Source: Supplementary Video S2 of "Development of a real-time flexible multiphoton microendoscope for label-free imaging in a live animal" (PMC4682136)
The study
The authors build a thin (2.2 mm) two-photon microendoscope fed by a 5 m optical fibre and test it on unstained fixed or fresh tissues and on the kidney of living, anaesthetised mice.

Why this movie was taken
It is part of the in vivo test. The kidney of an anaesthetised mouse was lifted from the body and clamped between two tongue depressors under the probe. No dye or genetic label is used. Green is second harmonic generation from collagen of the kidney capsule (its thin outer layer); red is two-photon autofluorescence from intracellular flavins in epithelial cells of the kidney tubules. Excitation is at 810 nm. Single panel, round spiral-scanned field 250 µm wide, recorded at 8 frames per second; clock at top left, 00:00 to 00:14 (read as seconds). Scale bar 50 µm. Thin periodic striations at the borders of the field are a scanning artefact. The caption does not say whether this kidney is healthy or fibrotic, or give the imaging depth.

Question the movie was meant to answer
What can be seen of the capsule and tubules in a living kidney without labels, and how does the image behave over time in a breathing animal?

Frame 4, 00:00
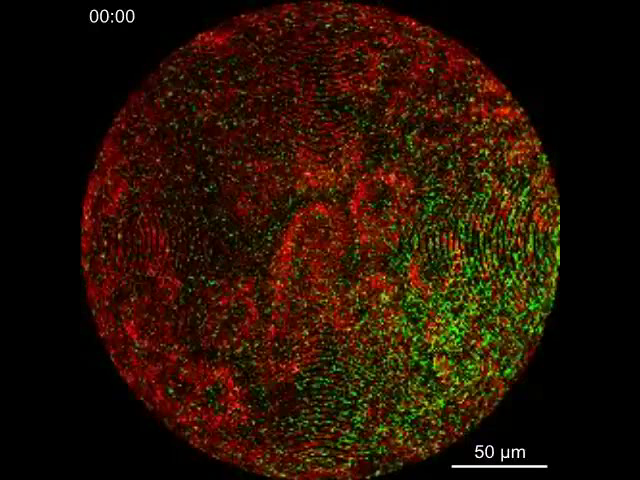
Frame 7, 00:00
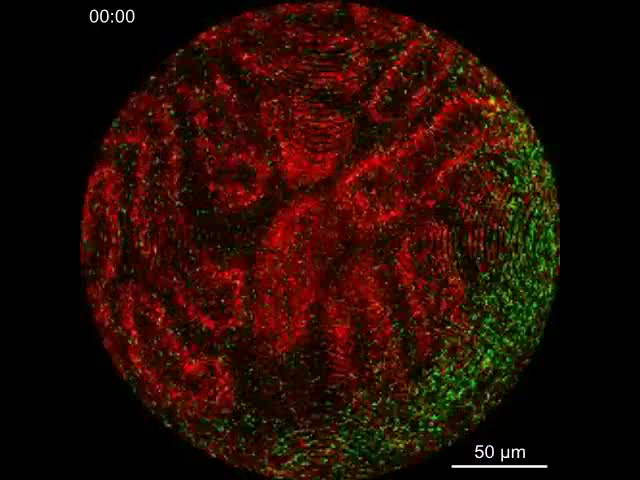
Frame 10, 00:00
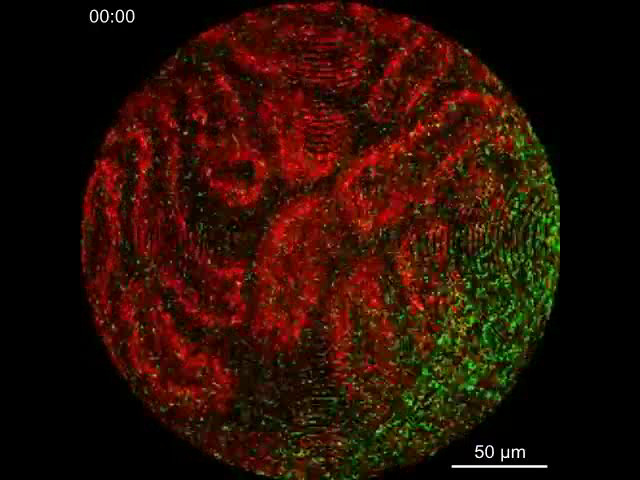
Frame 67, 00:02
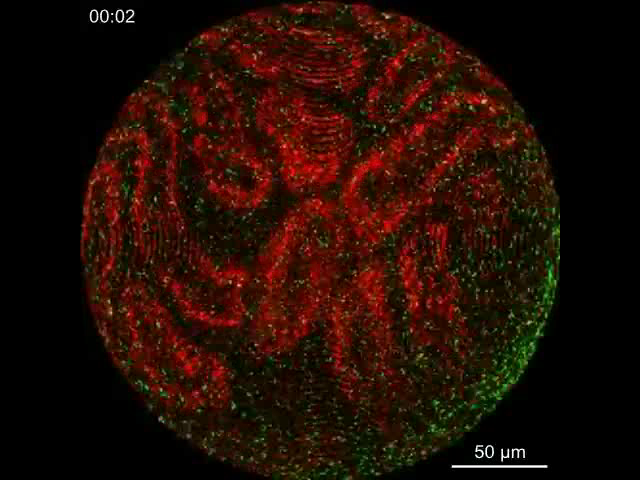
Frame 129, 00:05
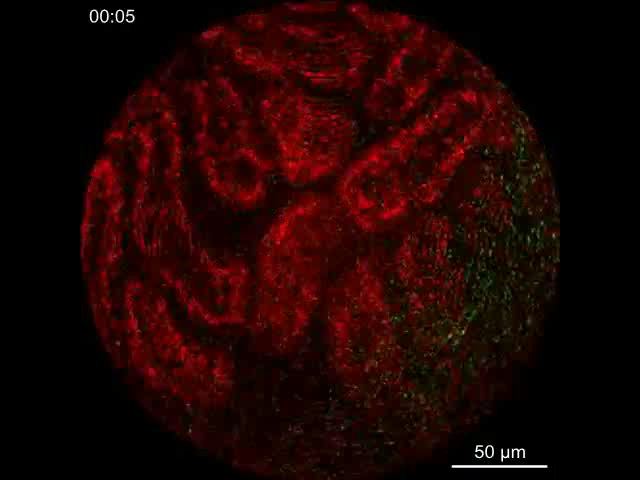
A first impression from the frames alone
Capsular collagen and tubule layout form four combinations, as if they follow the same cycle out of phase. Seen: similar deep tubule layouts (long tubule closed to a ring, far tubules faded, epithelial profiles in the flank) occur with abundant flank collagen (frame 4; partly 31 and 349) and with almost none (83, 93, 298, 308, 318). The recoiled layout also occurs with abundant collagen (72, 113, 154, 277) and with little (42, 165, 216, 257, 267, 310). Display scaling is not the whole answer, because collagen-channel grain is strong in 93, 216, 267 and 318 while flank collagen stays weak. Spiral timing is also a poor fit: in 310, tubules at the far rim, scanned at a similar radius and so probably at a similar moment, are already back while the flank is dark. Earlier notes saw collagen spread before tubules fade and clear after they return, which would give one loop per cycle. Inference: the capsule may shear or slide over the cortex with a lag, or the organ may tilt by different paths out and back. A mundane rival is a one-scan offset between the two channels when they were merged.

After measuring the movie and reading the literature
Two colours of kidney movie are mis-timed
In this one film of a living mouse kidney the collagen seems to move out of step with the tubules, but the two colour channels match best when re-paired two seconds apart, after which collagen and tubules change together in 102 of 109 usable scans.

The raw channels and a breathing trace are not available, so the cause below is inferred; the mismatch itself is measured, in one movie.

A clamped kidney in an anaesthetised mouse still moves. Its tubules switch between two layouts at 2.89 Hz, about 174 per minute. Breathing is the likely source, but nothing recorded proves it. 

The reader noticed that capsular collagen on the right flank comes and goes without respect for tubule layout. For the film as published this is correct: the four combinations hold 12, 18, 23 and 63 of 116 scans, with no association. Against cycle phase, collagen goes dark about a fifth of a cycle after the tubules move, tracing a significant loop. The lag survives comparison at equal scan radius and normalisation for display gain.

A biological reading would be a capsule sliding over the cortex. The test uses the fact that no two cycles are quite alike. If the colours shown together were recorded together, the quirks of a cycle should match at zero delay. They match instead when each green scan is paired with the red scan 16 places later, two seconds on. In 109 usable scans the correlation goes from -0.19 to -0.92, a monotone curve explains 88% of collagen variation instead of 12%, and 102 scans fall in the two expected classes. With all 116 scans the figure is -0.81, again best at 16. The same shift wins in 9 of 10 overlapping windows and is a near tie in the tenth. Time-reversed controls have no consistent winner. The last 15 usable green scans match the opening red scans by wrap-around (r=-0.95), as if one series had been rotated. Video S3, through the same pipeline, is aligned to within about one scan.

Evidence on the other side: without gain normalisation the search finds nothing useful in S2, seven exceptions remain, and fine texture correlates at zero lag, which I attribute to compression because the blue channel does the same. A small residual loop persists, no smaller than that left by a one-scan shift, so the loop area alone is not decisive.

A passive capsule cannot plausibly foretell the organ's irregular movements by two seconds. The economical explanation is that Video S2's colour series were merged 16 scans apart. The reader's merge suspicion was right in kind, wrong in size. The source paper reports no such offset in the text, supplement and kidney figures examined. Collagen-tubule relations should not be read from single merged frames of this movie.

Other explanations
Capsule shearing over cortex with a lag, or different tilt paths out and back: about 2%. For: a significant loop in the published pairing. Against: irregular cycles match only 16 scans apart, nearly six cycles, with collagen ahead; a passive capsule cannot anticipate the organ by 2 s (inference); the loop nearly vanishes at 16. Not tested directly: no vascular or capsule marker.
One-scan merge offset in S2 (the reader's rival): about 1%. Shift +1 gives a wrong-signed relation (about +0.49 Spearman) though loop area becomes small (0.59), so loop area alone does not separate +1 from 16; monotone R2 does (0.00 against 0.68 in all scans). Shift -1 leaves an equal loop of opposite sense (3.55).
Spiral timing: present (red phase 0.455 at centre, 0.314 at rim, sign as for an outgoing spiral) but the lag persists at equal radius; rejected as the cause.
Display scaling: contributes. Low-gain scans (frames 24, 43, 165, 168, 196, 311, 352) make most outliers; gain-normalised contrast keeps the loop until re-paired.
Chance match of periodic signals: about 2%. Near-period lags do correlate and reversed controls reach -0.78 overall (single windows up to -0.92), but never at one consistent shift.

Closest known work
PMC4682136 (source, opened): same movie; reports no offset and claims no motion artefact. PMC10164931 (opened, passages): nearest in subject; kidney intravital two-photon imaging with capsule SHG and tubule autofluorescence, breathing displacement and warped z-stacks; no capsule lag or channel offset in those passages. PMC7187339 (opened, passages): review of intravital motion artefacts; same class of motion, no channel offset in those passages. PMC3304801 (abstract only): respiratory heart motion with hysteresis. Searches for capsule sliding, channel offset, or a correction to this paper returned no match. What is left as new is only a data-quality note on Video S2.

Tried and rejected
One-scan shifts. Shift 2, promising at first but a phase alias. Spiral timing by radius band. Texture bleed-through as a synchrony test: swamped by compression leakage. Phase residuals within 4 scans: nothing clear. Change-rate and brightness lags in S3: weak, 0 to +1 or inconsistent. Un-normalised green in S2: no useful lag. Matching Fig. 5b to single scans by eye: undecidable. A check failed on syntax.

